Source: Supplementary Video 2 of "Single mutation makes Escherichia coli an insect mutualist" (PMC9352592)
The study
The authors passage Escherichia coli through successive generations of the stinkbug Plautia stali, choosing each inoculum from the host with the greenest body colour or the earliest adult emergence, and ask how the bacteria and the host change.

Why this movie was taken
It is part of comparing the evolved lines with their starting strains outside the insect, at the single-cell level. Four panels, left to right: ΔintS (control, normal mutation rate); ΔmutS (control, hypermutating, DNA mismatch repair gene deleted); CmL05G13 (ΔmutS-derived, colour-selected line 05, generation 13); GmL07G12 (ΔmutS-derived, growth-selected line 07, generation 12). The printed word "improved" refers to the host insects, not to anything measured here. Phase contrast, 100× oil objective, no fluorescent marker. Bacteria are enclosed in rectangular microchambers etched in a glass coverslip under a cellulose membrane, and fed with flowing lysogeny broth. One frame every 3 min; printed clock 00:00 to 04:30 (h:min). Scale bar 10 µm.

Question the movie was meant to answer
How do individual cells of each strain grow and divide over time, and do the strains differ?

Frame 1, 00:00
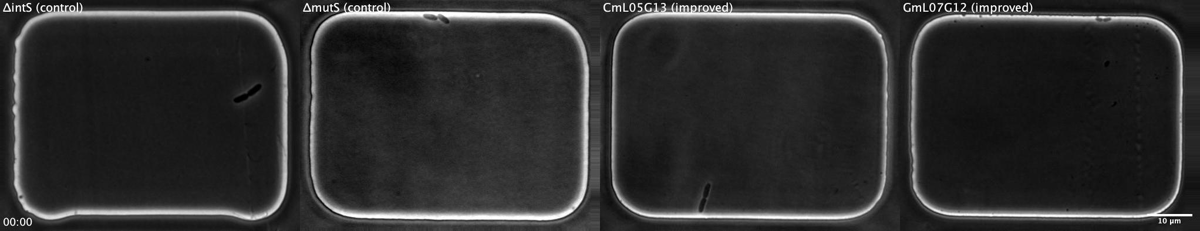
Each chamber holds a founder population of one or two *E. coli* cells, with nearly all the space still open for their descendants. *E. coli* normally lengthens by inserting new wall along its sides while copying its chromosome, then an FtsZ ring at midcell directs septation into two daughters. Broth flowing past the cellulose membrane should keep nutrients supplied and carry waste away, so growth should mostly reflect each strain's own physiology until crowding sets in. Loss of MutS leaves replication mismatches uncorrected; this speeds the supply of mutations but need not change growth directly. The movie can therefore ask whether lines selected through the insect now elongate, divide, move or pack differently from their parents.

The ΔintS founder is a long rod with a midcell notch, probably two daughters finishing division. ΔmutS starts as two short cells against the wall, with the chamber interior empty in the close-up. CmL05G13 starts as a slender end-to-end pair, and GmL07G12 as two short cells lying end to end in the wall's halo, together about 3 µm long; the specks inside its chamber are too small to call cells. Because founders differ in size and cell-cycle stage, doubling times will compare strains better than raw counts. One still frame cannot show growth or motility.

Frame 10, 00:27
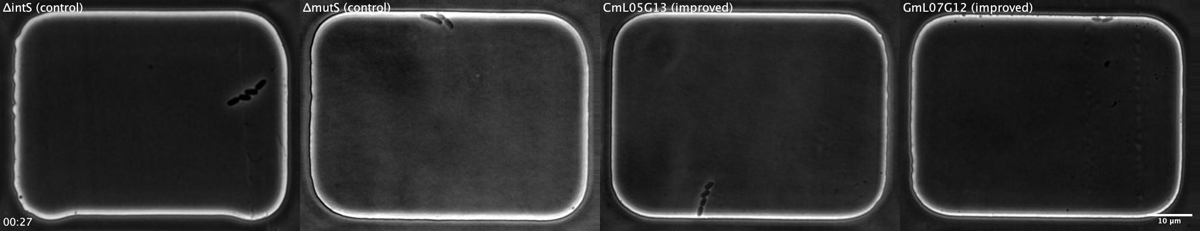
The ΔintS and CmL05G13 founders are already growing and dividing, with no obvious long lag. The ΔintS pair lengthens steadily, new constrictions appear by about 00:18, and by 00:24 it is a zigzag chain of about four cells. This supports the earlier reading of two daughters near separation: each has now grown and begun or finished its own septation. CmL05G13 follows a similar course, staying a nearly straight rod until about 00:18, then kinking into several short segments. Kinks at the junctions probably form because elongating daughters push end to end while still joined or touching at their new poles. All the families stay where they started, so no swimming is evident.

ΔmutS divides too: one of its two founders constricts from about 00:12 and is two daughters by 00:21, one of them half hidden in the wall's halo, while the other founder only elongates. GmL07G12 shows no division yet, but its two cells lengthen within the halo, together spanning about a third more by 00:27; the interior specks do not grow, consistent with their not being cells. The first divisions may only reflect founder cell-cycle stage, so no strain ranking is justified yet.

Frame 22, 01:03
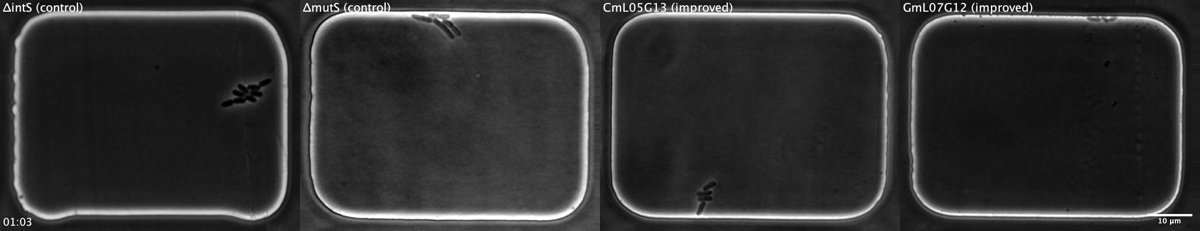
The ΔintS family has gone through roughly another round of division, from about four cells to about eight. As its cells lengthen, they slide past one another and lie side by side, turning the zigzag chain into a small raft. Pushing between growing neighbours, with some adhesion between them, probably explains this folding better than swimming, since the family stays in place. One doubling in about 35–40 min is a rough estimate from one family.

CmL05G13 also rearranges its chain into a compact stack, but the family gains less total cell area than ΔintS; its earlier kinking therefore reflected separation more than rapid growth.

ΔmutS goes from three cells to about six. Its undivided founder splits by about 00:54, and both daughters of the first division septate by about 01:03, one pair projecting into the chamber and one lying in the wall's halo. Mismatch-repair loss has therefore not stopped growth.

GmL07G12 also divides along the wall: one founder constricts by about 00:45 and is two cells by 00:54, while the other has a midcell notch by 01:03. It now has three to four short cells, so it is growing more slowly than the controls rather than lagging.

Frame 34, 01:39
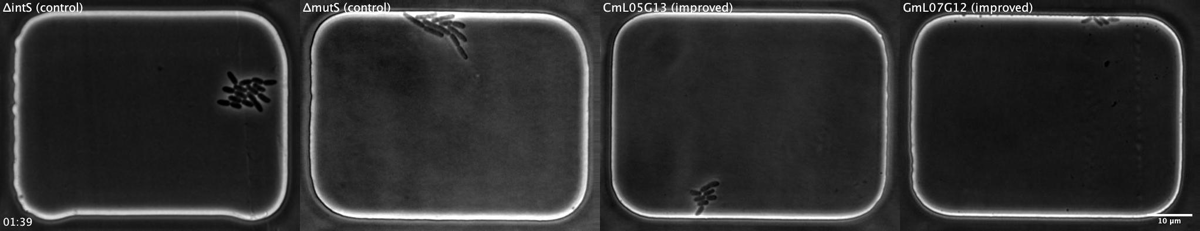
All four families are growing, at visibly different paces. The ΔintS family completes roughly another doubling, from about eight cells to about fifteen, in 36 min. This matches the earlier estimate and suggests that broth supply is not yet limiting. Its new daughters wedge between sisters, rounding the raft into a compact cluster.

ΔmutS cells keep septating, going from about six to ten or eleven and fanning obliquely into the chamber. The wall probably blocks expansion on one side, so elongation pushes the cells inward. With this near-doubling, ΔmutS shows no sign of a lasting growth defect.

CmL05G13 also adds cells, but they stay short and the family's area increases little, so slower mass growth with continued division is plausible.

GmL07G12 completes the second founder's division by about 01:12 and then holds four rods that lengthen without dividing again; two of them tilt out of the wall's halo into the chamber. No family sheds cells into open space, so there is still no sign of swimming.

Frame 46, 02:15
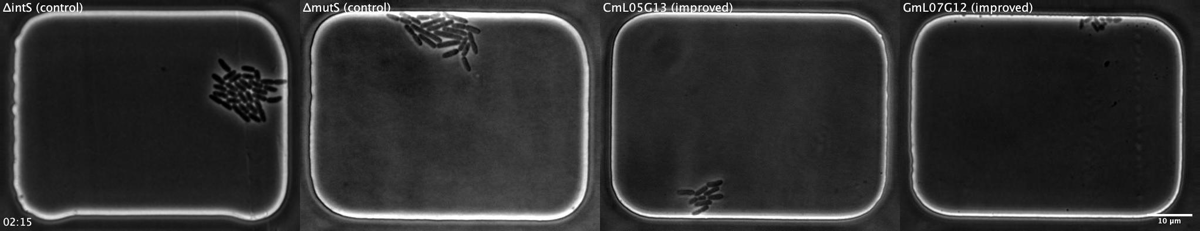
In the GmL07G12 family, one rod loses its rod shape while the controls keep growing at nearly full pace. A bulge appears on its side at about 01:48, and by 01:57 it is a round body about 1.1 µm across, which then enlarges to about 1.3 µm by 02:15 without dividing. A rod keeps its shape only while its peptidoglycan wall is intact, so this is probably a local wall failure producing a spheroplast-like or L-form-like cell. Other GmL07G12 cells stay rods, and some divide.

ΔintS approaches another doubling, and ΔmutS goes from about ten cells to the high teens. In ΔmutS, end-to-end sisters at the colony's edge buckle apart by about 01:51, and the inner one swings sideways. Each then lengthens and divides, the outermost by about 02:09, roughly half an hour after its sisters became distinct. Elongation pushing against neighbours probably breaks their polar contact. This strengthens the view that losing mismatch repair does not itself slow growth here.

CmL05G13 adds only a few cells. Because both passaged lines derive from ΔmutS, their slowness probably reflects changes acquired during passage: selected regulatory or metabolic mutations, or accumulated damaging ones. Growth alone cannot separate these, and a single family per strain remains limited evidence.

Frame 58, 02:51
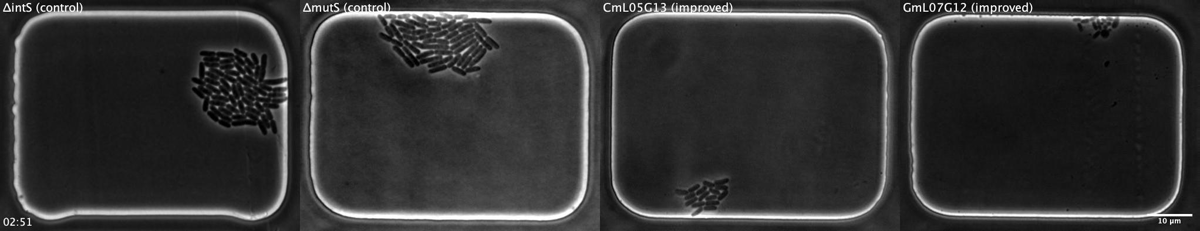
Both control families complete about one more doubling, while the insect-passaged lines add less. In ΔmutS, the outermost cell, born around 02:09, lengthens, constricts by about 02:39 and is two kinked daughters by 02:45. This direct generation time of roughly 35 min is close to the ΔintS doubling estimate, further evidence against a growth cost from mismatch-repair loss itself.

That cell also swings from jutting outward to lying along the colony edge, probably because growing neighbours push its inner pole sideways. Behind it, sisters pack into patches of parallel rods and the colony front becomes smoother. Cells inside both control colonies still lengthen and divide, so broth probably still reaches them through the membrane.

CmL05G13 gains a few short cells in a compact cluster, so it is slow rather than arrested. In GmL07G12, the round cell keeps swelling, from about 1.3 to 1.8 µm across, without dividing, and smaller round bodies gather behind it. The rod beside it still septates, its outer daughter swinging free by about 02:48. So mass growth continues in the round cell while rod shape and division have failed there. With broth supplied to all, the passaged lines' slowness looks intrinsic, though chamber differences remain possible.

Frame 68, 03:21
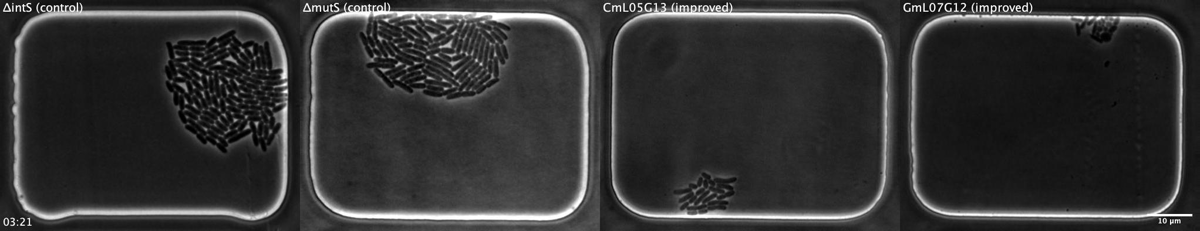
Both control families nearly double their area again in 30 min. The continued pace suggests that even enclosed cells still get enough broth through the membrane. Individual rods remain distinct in a single layer, probably because the membrane holds them flat, so new mass must push the colony outward.

That pressure repeatedly rearranges the ΔmutS colony. By about 03:06, cells at its free edge buckle into a V, opening a triangular gap behind them; by 03:21 the outer cells lie along the margin and the gap has largely closed. Deeper inside, parallel rods form patches with their poles in register, probably because related cells elongate and divide nearly together. Another gap opens where differently angled patches meet, a sign of poor packing rather than cell loss. ΔintS likewise closes a notch near its wall.

CmL05G13 gains about a third in area. GmL07G12 gains a similar fraction, but part of that is swelling: its round cell reaches about 2.1 µm across, roughly twice a rod's width, with several smaller round bodies packed between it and the wall while flanking cells stay rod-shaped. Neither line catches up, which weakens a simple long-lag explanation and favours persistently slow growth.

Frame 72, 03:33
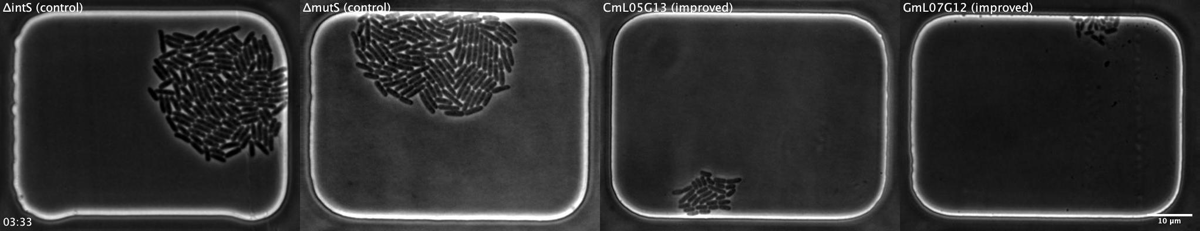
The large round GmL07G12 cell most likely bursts. At 03:24 it is still swelling, about 2.2 µm across and dark; at 03:27 it has vanished, leaving only faint granular debris where it lay, and no body of that size appears elsewhere in the chamber. The family loses nearly a tenth of its area and the rods around it shift. A second, smaller round body disappears between 03:30 and 03:33, while the neighbouring rods persist. Lysis is what a wall-deficient cell would be expected to suffer under turgor in broth, since peptidoglycan normally bears that load. A few remaining rods separate into daughters meanwhile, so the loss is confined to the misshapen cells.

Both control colonies gain roughly a quarter to a third in area in 12 min, broadly consistent with their earlier 35–40 min doublings. Growth inside the ΔmutS colony pushes its free edge outward and narrows the gap between patches. By 03:27 two patches of parallel rods meet in a chevron, probably because each lineage elongates along its own axis while neighbours limit rotation. Most rim cells stay parallel to the margin, but two neighbouring rods pivot to point outward, probably levered by growth behind them.

CmL05G13 gains roughly a tenth in area.

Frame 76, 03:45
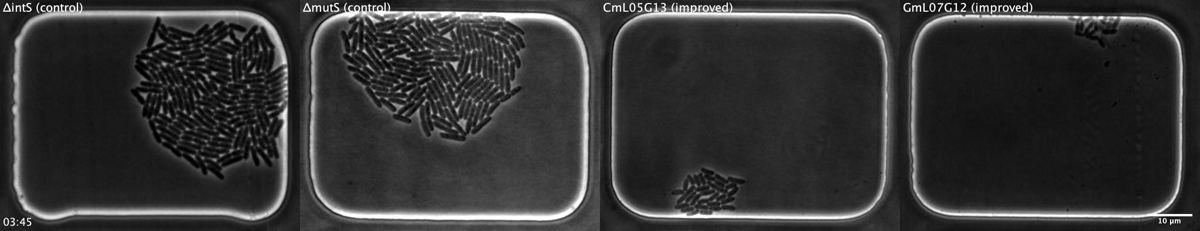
Growth inside the ΔmutS colony is now forcing its outer layer apart. Two rim cells that lay end to end along the tip lose contact by about 03:42, as obliquely aligned rods behind them lengthen and one pushes its pole toward the margin. A gap opens just behind, where the two chevron patches diverge. Each patch extends along its own axis, so the rods probably cannot rotate fast enough to fill the space; no cell is lost there. Both controls gain roughly a quarter in area, about what a 35–40 min doubling predicts for 12 min, so crowding has not visibly slowed them.

CmL05G13 gains about a tenth, and its cells stay shorter than the controls'. In other *E. coli* work, slowly growing cells are usually smaller, so short cells fit slow mass growth, although a mutation affecting size could also contribute. In GmL07G12, another small dark body at the cluster's outer edge vanishes between 03:39 and 03:42, probably a further lysis, leaving a faint smear. A dim round cell persists by the wall. The rods carry on: one at the free edge develops a clear midcell constriction by 03:45, so cell loss and division are running side by side in this family.

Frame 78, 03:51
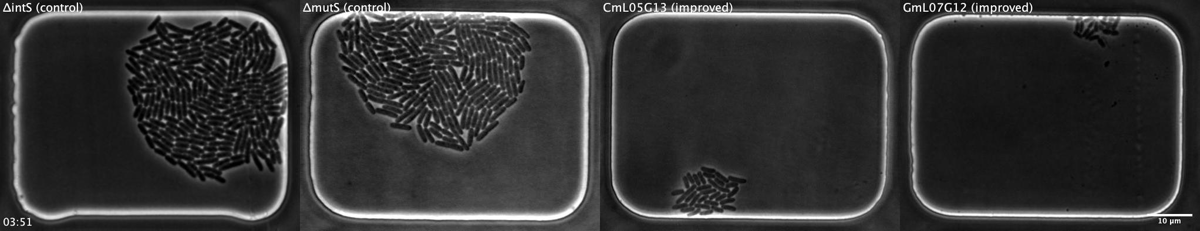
Cells at the free edge of the ΔmutS colony divide close together in time. Two neighbouring rods beside the marginal notch begin to bend at midcell by 03:48, and by 03:51 each is a kinked pair of daughters. The oblique rods next to them also resolve into shorter cells, and a longer rim cell farther along splits in two. If the neighbours are close relatives, they probably inherited similar size and cell-cycle stage, which would keep their septation in step. This strengthens the earlier inference from poles in register. The kinks show polar contact giving way as septation finishes and neighbours push. The gap between the diverging patches narrows but persists, so growth is not yet filling it.

Both controls keep expanding by roughly a tenth, as a 35–40 min doubling predicts over 6 min. CmL05G13 gains about 7% in area, in line with a doubling of about an hour. In GmL07G12, the constricted rod at the free edge resolves into two end-to-end daughters by 03:51, so its surviving rods complete septation even after the loss of the round cells.

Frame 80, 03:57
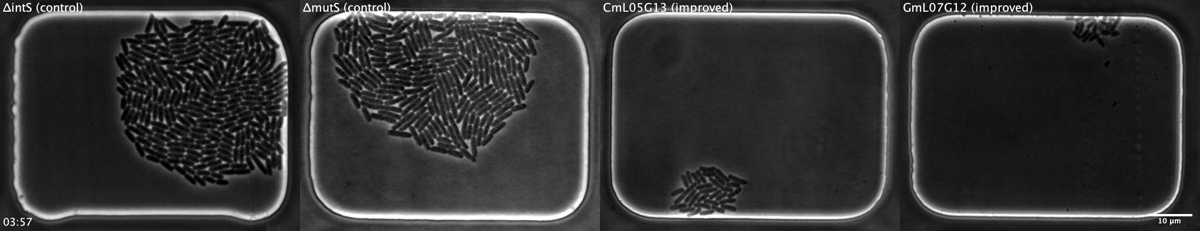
Growth in the ΔmutS colony is now closing the notch that recent divisions left at its margin. The kinked daughters formed beside it by 03:51 fold further apart: the inner ones tilt to join the neighbouring oblique rods, while the outer ones lie side by side and shift toward the rim cell across the notch until they almost touch. Continued elongation behind them, with separating poles acting as hinges, probably drives this folding.

A long rim rod near the tip has only a faint midcell constriction at 03:54 but is two distinct daughters by 03:57. The rim cell across the notch lengthens by roughly a tenth without a clear division. Septation is therefore staggered, so close timing holds only for small groups of neighbours. The single-cell lengthening fits a 35–40 min doubling.

ΔintS also keeps advancing into open space, with no sign of crowding limiting it. CmL05G13 gains about 8% in area and GmL07G12 about half that, so both grow, slowly.

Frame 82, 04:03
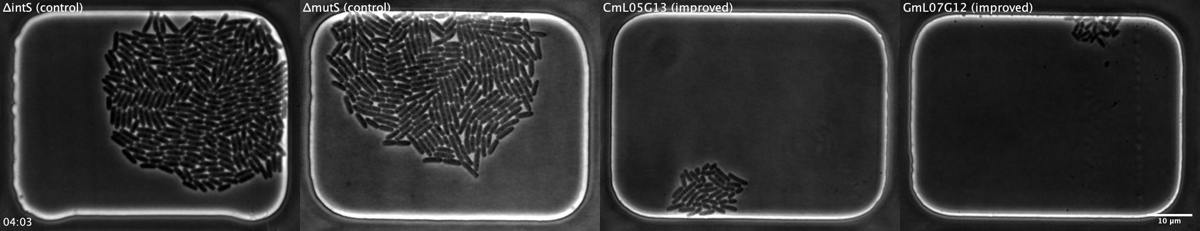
Collective growth inside the ΔmutS colony drives its tip outward by roughly 3.5 µm in 6 min, while the tip cell itself lengthens by only about 15%. Both of its poles advance, so cells behind it, many aligned toward the tip, are carrying it forward. The colony lengthens proportionally more along this axis than it widens, probably because each rod elongates mainly along its own axis and the wall blocks backward expansion.

The two daughters resolved by 03:57 lengthen along the rim without visibly dividing again, as expected early in a cycle of about 35 min. On the opposite margin, rim rods also elongate, and one pivots more nearly parallel to the edge. Small gaps behind the margin persist, so the earlier notch closure was only partial.

ΔintS keeps advancing into open space. CmL05G13 enlarges slightly. In GmL07G12, the sister rods at the free edge begin to fold at their shared pole, the outer one tilting as both lengthen, and the family gains about 5%. The growth contrast between strains stays intact.

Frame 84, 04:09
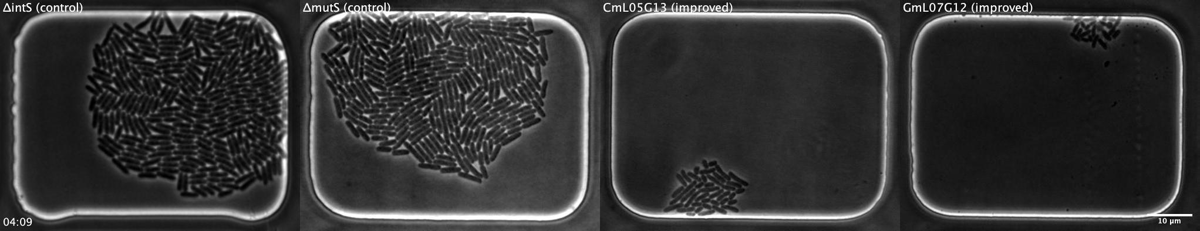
Growth deep in the ΔmutS colony is closing packing gaps near the wall. At 04:03 two triangular gaps flank a pair of obliquely touching rods; by 04:06 one rod has swung steeper and lost close contact with its partner, and by 04:09 the right-hand gap has closed and the left one has narrowed. Lengthening neighbours probably lever the rods round until they fit, supporting the earlier view that such gaps are packing defects, not sites of cell loss. Some voids persist where differently angled patches meet.

Cells farther from the wall shift more than those near it, as expected if cells throughout the layer elongate and their displacements add up. The tip now advances only about 1.5 µm in 6 min while the flanks also spread, so the earlier fast tip advance was probably a local rearrangement rather than a steady rate.

ΔintS, blocked by one wall, pushes its free side roughly 3.5 µm into open space. CmL05G13 and GmL07G12 each gain about 8% in area; in GmL07G12 the two sister rods at the flank fold from end to end toward side by side.

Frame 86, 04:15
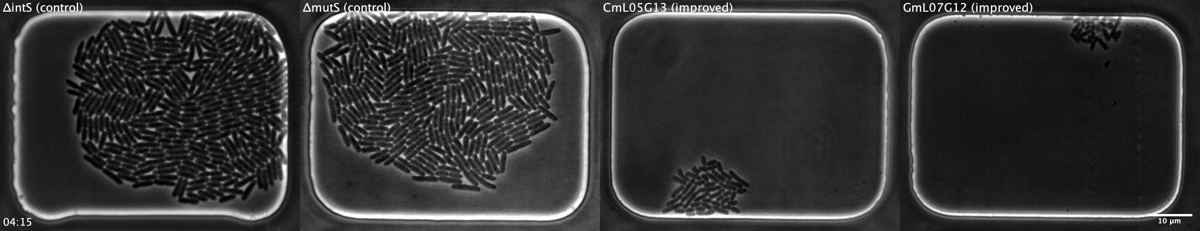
The ΔintS colony keeps growing throughout its packed layer and pushes its free edge about 4 µm into open space, while a rim rod followed through the interval lengthens by only about 10%. Cell lengthening fits the 35–40 min doubling, so most of the edge's advance is probably the summed growth of cells behind it. Two neighbouring rods are thrust outward and now project beyond the rim, whereas cells farther along stay nearly parallel to it. Behind them, rows of differently tilted parallel rods travel outward largely intact, suggesting that side contacts keep groups aligned. A triangular gap opens deeper inside by 04:12 and persists, most likely another packing defect, with no lysis evident in this colony.

The ΔmutS colony widens, and its outward-pointing tip rods swing toward the margin, blunting the tip; this supports the earlier view that its surge was local. CmL05G13 gains under a tenth in area and GmL07G12 about 7%, so both remain far behind.

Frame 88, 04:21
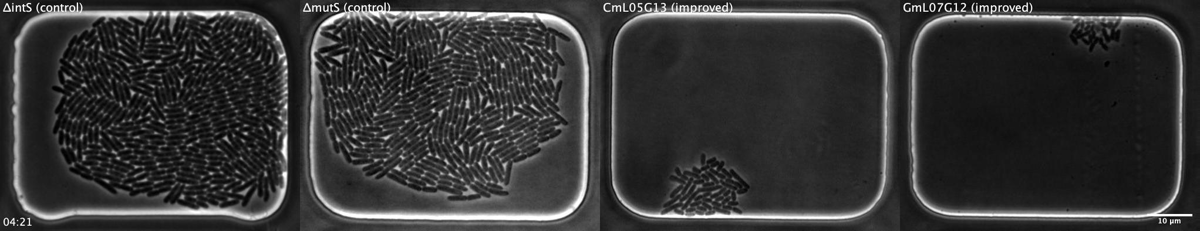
Growth and septation continue together at the ΔmutS colony's flank, while elongation behind it pushes that margin outward by roughly 1.5–3 µm in 6 min. A notched rim rod resolves into two end-to-end daughters by 04:21, with a slight kink between them as the margin spreads. Just behind, obliquely stacked rods resolve into two shorter ranks with their poles aligned, again suggesting that close relatives septate nearly together. A long diagonal file keeps its direction as it moves outward between differently tilted patches, so neighbours probably carry it as a group. Small gaps persist where the patches meet.

The colony's other flank now all but touches the side wall, so confinement may soon redirect expansion, though no slowing is visible.

ΔintS advances its free edge by about 4 µm, and its triangular inner gap largely closes, supporting a packing defect over cell loss. CmL05G13 gains about 4% and GmL07G12 about 6%, with an outer GmL07G12 rod constricting at midcell, preserving the strain contrast.

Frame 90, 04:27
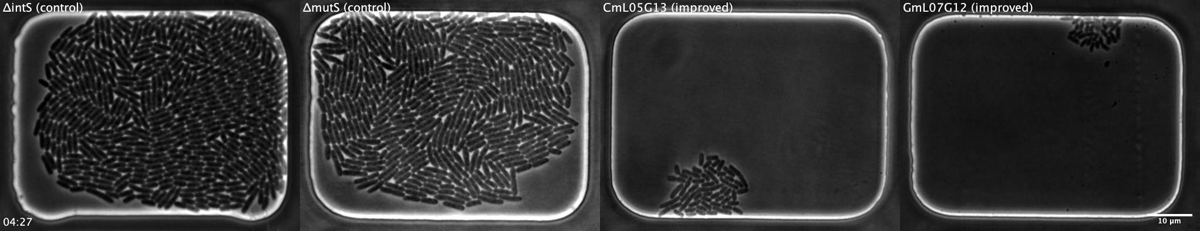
One flank of the ΔmutS colony has reached its side wall, and confinement now shapes its growth there. Beside the wall the rim advances only about 0.5–1 µm in 6 min, while rods facing the open corner are carried roughly 3 µm. Contact with the wall probably redirects the push from cells behind toward free space, as the last note anticipated.

A long rim rod there resolves into two kinked daughters by 04:24, and the outer one swings nearly parallel to the wall. A diagonal rod beside it also steepens, and a small gap opens where it diverges from the transverse stack behind, another packing defect. Septation therefore continues under this early confinement.

ΔintS shows the same bias: its side near a wall barely advances, while its free edge moves about 4 µm. Neither control visibly slows.

CmL05G13 gains almost a tenth in area, with one short cell separating a little at its edge, and GmL07G12 gains about 5% as rods at its free edge divide. Both still have ample open space, so crowding cannot explain their slowness.

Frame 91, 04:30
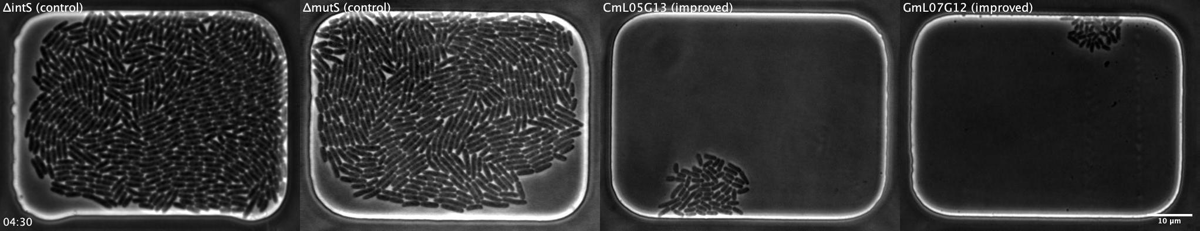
The ΔmutS colony now also reaches the opposite side wall: the longest outward-pointing rod on its free flank is carried about 1 µm until its pole meets it. On this side the wall-facing rim and the corner-facing rim advance by similar amounts, roughly 1–1.5 µm in 3 min, so confinement has not yet redirected growth here as it did on the first flank. Septation continues: a long rod at the corner-facing margin resolves into two kinked daughters, while the recent sister pair near the wall parts at its shared pole as the outer cell tilts.

ΔintS nearly fills its chamber. CmL05G13 rearranges slightly, and GmL07G12 ends as a clump of roughly 25–30 cells, nearly all short rods, with one or two dim rounded bodies still near the wall. By the end, CmL05G13 covers about a tenth of a control's area and GmL07G12 about a twentieth despite open space and supplied broth. That favours an intrinsic growth cost outside the insect, probably from mutations acquired during passage rather than mismatch-repair loss itself. In GmL07G12, loss of round cells adds to slow growth. One family per strain cannot identify those mutations or show how they affect the host.

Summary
*E. coli* rods lengthen along their sides, divide near midcell and push neighbours outward, so each chamber records the growth of one founder family. With broth flowing, ΔintS divided early, reached about eight cells by 01:03, and then doubled roughly every 35–40 min. ΔmutS divided first by 00:21, had about six cells by 01:03 and kept a similar pace; a cell born around 02:09 had divided by 02:45. Early chains buckled into clusters, and by 03:45 both controls were single-layer mosaics of aligned patches. Elongation rotated cells, opened and closed packing gaps, and drove the margins outward. By 04:30 both nearly filled their chambers without clear slowing.

CmL05G13 and GmL07G12 stayed small. Between 02:15 and 04:30, CmL05G13 grew about fourfold and GmL07G12 about threefold, against roughly eleven- to fourteenfold for the controls. They are slow, not arrested. GmL07G12 also lost cells: one rod bulged at about 01:48 into a round cell that swelled from 1.1 to 2.2 µm without dividing, then disappeared between 03:24 and 03:27, leaving debris, most likely by lysis; two smaller bodies followed by 03:42. I saw no swimming, and no such cells in the other three families.

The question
The movie answers this partly. Qualitatively the contrast is clear: all four strains grow by elongation and binary division, but both insect-passaged lines enlarge much more slowly, and GmL07G12 alone forms round cells that fail. Starting from small founders at 00:00, the families already differ at 02:15, and the difference widens at 03:45, 04:09 and 04:30. Controls double in about 35–40 min; rough area estimates suggest about an hour for CmL05G13 and 70–75 min for GmL07G12, the latter net of lysed cells. ΔmutS keeping pace with ΔintS argues against mismatch-repair loss alone as the cause. Exact rates are not settled: there is one family per strain, founders differ, and the wall halo hides some GmL07G12 cells. The movie does not identify mutations or explain host improvement.

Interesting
1. Lines selected for different host traits both grow slowly. They may share a change in a global regulator such as cAMP–CRP, or simply carry mutational load. Elsewhere, deleting cyaA or crp alone makes *E. coli* mutualistic to this host (PMC11389372), and CmL05G13 and ΔcyaA both form small colonies from attenuated growth (PMC13343899). The slowness is fairly certain here; a shared cause is a guess. Sequence both lines, put single mutations into the unpassaged parent, and time many families.

2. A GmL07G12 rod turned round, kept gaining mass and then vanished. Round shape with growth but no division suggests a failed peptidoglycan wall, and *E. coli* normally needs that wall against turgor in dilute medium (PMC7991099). Another movie of this study labels similar round cells "L-form". Confidence is high for the rounding and loss, moderate for lysis, low for the cause. Stain peptidoglycan and membrane, add osmotic support to see whether round cells survive, and count them across many families of both lines and ΔmutS.

3. CmL05G13 cells look shorter than control cells and form a ragged cluster with less obvious alignment. Slow growth may reduce cell size, and shorter rods should align less strongly; altered adhesion is another possibility. Confidence is moderate for length, low for cause. Segment many cells, and compare controls slowed in poorer medium to the same growth rate.

